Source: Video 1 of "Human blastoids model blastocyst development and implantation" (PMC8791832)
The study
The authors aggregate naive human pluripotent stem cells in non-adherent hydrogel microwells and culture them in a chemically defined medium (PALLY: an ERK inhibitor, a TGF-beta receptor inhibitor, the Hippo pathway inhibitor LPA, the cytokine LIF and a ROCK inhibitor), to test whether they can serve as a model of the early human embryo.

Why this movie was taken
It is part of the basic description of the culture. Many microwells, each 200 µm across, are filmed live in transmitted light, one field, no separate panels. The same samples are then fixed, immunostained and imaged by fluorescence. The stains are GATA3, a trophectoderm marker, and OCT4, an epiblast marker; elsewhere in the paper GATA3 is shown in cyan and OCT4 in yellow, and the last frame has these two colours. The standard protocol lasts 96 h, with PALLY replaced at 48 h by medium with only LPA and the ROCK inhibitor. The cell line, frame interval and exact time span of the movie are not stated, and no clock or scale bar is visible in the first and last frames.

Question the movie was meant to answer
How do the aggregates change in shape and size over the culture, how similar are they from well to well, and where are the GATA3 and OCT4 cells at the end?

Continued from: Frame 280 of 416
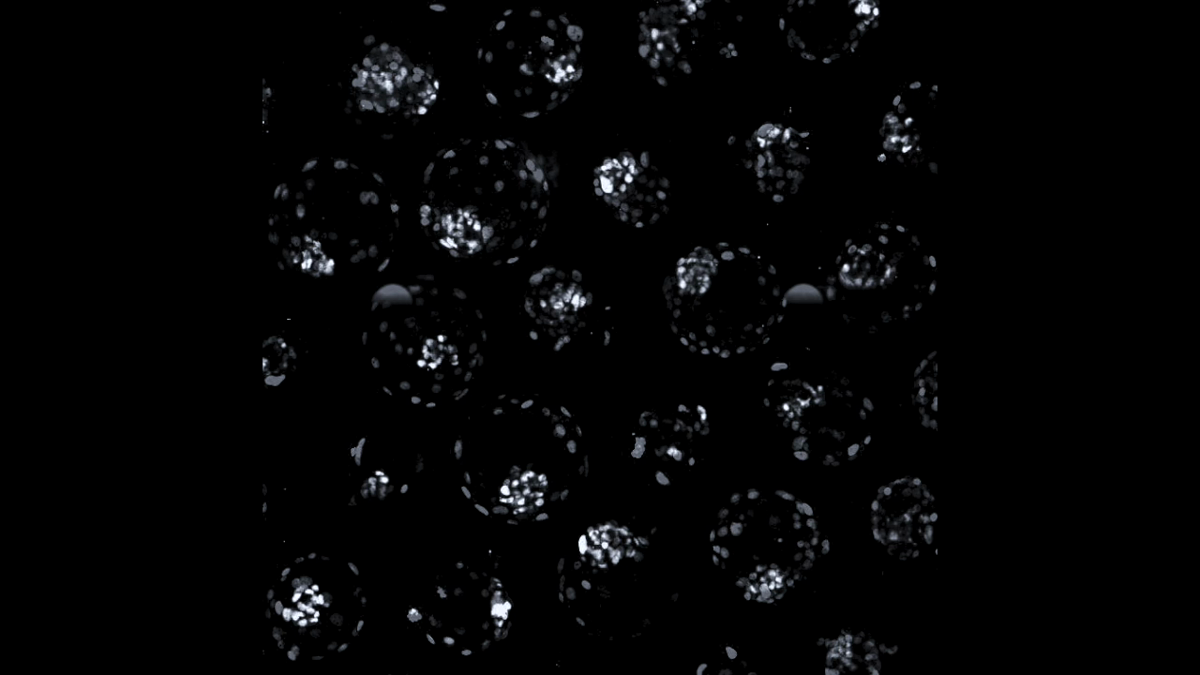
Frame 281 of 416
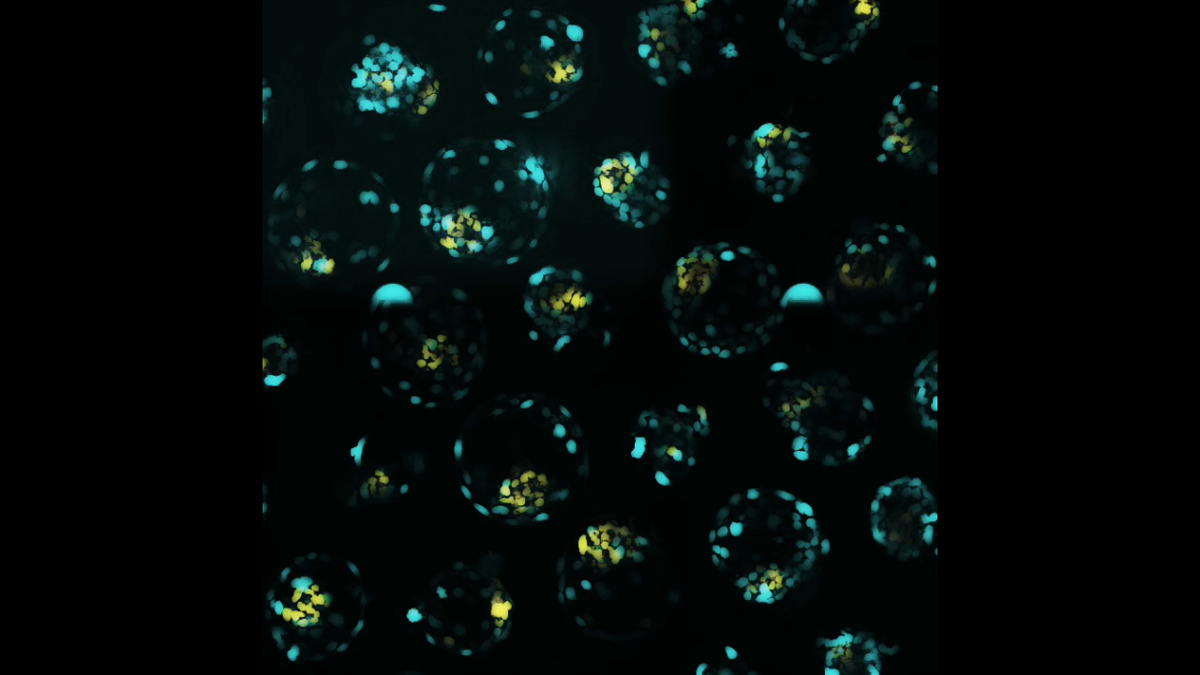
The aggregates have sorted two cell identities into blastocyst-like positions: GATA3 marks the thin wall and OCT4 the compact inner cluster. This answers the question left open by the live phase, because the dense pole seen beside most large cavities, including the early leader's, contains OCT4 cells. OCT4 cells were also the brighter nuclei in the previous stain, roughly twice as bright as GATA3 cells. Probably the outer cells acquired a trophectoderm program through polarity and YAP activity, while enclosed cells kept the OCT4 they started with, though these markers alone do not prove that mechanism.

Cavity size and fate can separate. Small, dense aggregates above and at the centre still have an OCT4 group beside GATA3 cells. The collapsed upper-left aggregate is mostly GATA3-positive, yet its small OCT4 group covers about as much area as in several cavitated wells, so an excess of GATA3 cells sets it apart. The lower-right-of-centre clump has only one or two clear OCT4 cells, and the cluster-poor aggregate at the lower right edge only faint OCT4.

GATA3 cells bordering clusters may be overlying wall; mixed signals could be overlap or co-expression, since human blastocysts do not confine OCT4 to the inner cells (PMC3669238). Brightness differs between image tiles, so expression levels cannot be compared across wells.

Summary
Naive pluripotent cells in these wells build blastocyst-like structures by sealing an outer epithelium, probably pumping ions so that water follows, and gathering the remaining cells at one pole. At frame 1 they were solid, knobbly clumps, mostly 70–110 µm across. Leaky surface bulges appeared by frame 37, the first clear cavities by frame 72, and pockets in over half the aggregates by frame 107. By frame 142 some pockets had resolved into one main cavity. Between frames 177 and 212 the leaders expanded almost to the 200 µm well walls, with thinning epithelia and compact inner clusters. Filling was slow. Collapse sometimes took a single image (between frames 227 and 230, 257 and 260, 270 and 272) and sometimes many, and was often followed by refilling; the wells were not synchronised, and late starters were still expanding at frame 277. After fixation, frame 280 showed nuclear arrangement, and frame 281 showed GATA3 in the wall and OCT4 in the inner cluster; that still is held to the end of the file. Polarity and YAP activity probably drive this split, but neither was imaged. No clock is visible and the live part repeats each of about 111 distinct images two or three times, so these times are frame numbers only.

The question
The movie answers the question partly. Shape and size are clear: solid clumps become walled, fluid-filled structures, many reaching about 160–195 µm (frames 1, 107, 177, 277). Similarity is moderate: at frame 277 roughly 12 of about 20 mostly visible wells hold one main cavity, while others are collapsed, knobbly or carry external vesicles. A single endpoint can catch an aggregate mid-collapse, so this count may underestimate how many can cavitate. Location is clear in most cavitated wells: GATA3 cells line the wall and OCT4 cells form one group at a side (frame 281). Co-expression, reproducibility across experiments, real timing and whether these cells match embryonic lineages remain open.

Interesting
Collapse and refilling: the early leader fell from about 150 to 115–120 µm by frame 142, then reached 195 µm by frame 212, and still ended with an OCT4 cluster. Junctions may fail and reseal without erasing fate. Sudden and slow losses may be different faults, rupture and leak. I am confident of the cycling, less of the cause. Test with a fluorescent dextran leak assay, live junction reporters and Na/K-ATPase inhibition.

Starting mass: the large paired upper-left mass fused and nearly filled its well with a cavity (about frames 120–175), then deflated and ended dense and mostly GATA3-positive, with a small OCT4 group; the other large pair, at the top edge, also cavitated and collapsed. A small clump left of centre nearly filled its well and kept an OCT4 group. Excess cells may disturb cavity stability or add GATA3 cells. Confidence is low, from few wells. Test by seeding defined cell numbers and tracking live fate reporters.

External vesicles: thin-walled bulges persist outside several clumps and contain few nuclei. Single trophectoderm-like cells may pump fluid before joining a continuous epithelium, or these may be swollen, dying cells. Confidence is moderate that few cells enclose them, low on identity. Test with membrane reporters, ZO-1 and GATA3 staining, and death dyes.

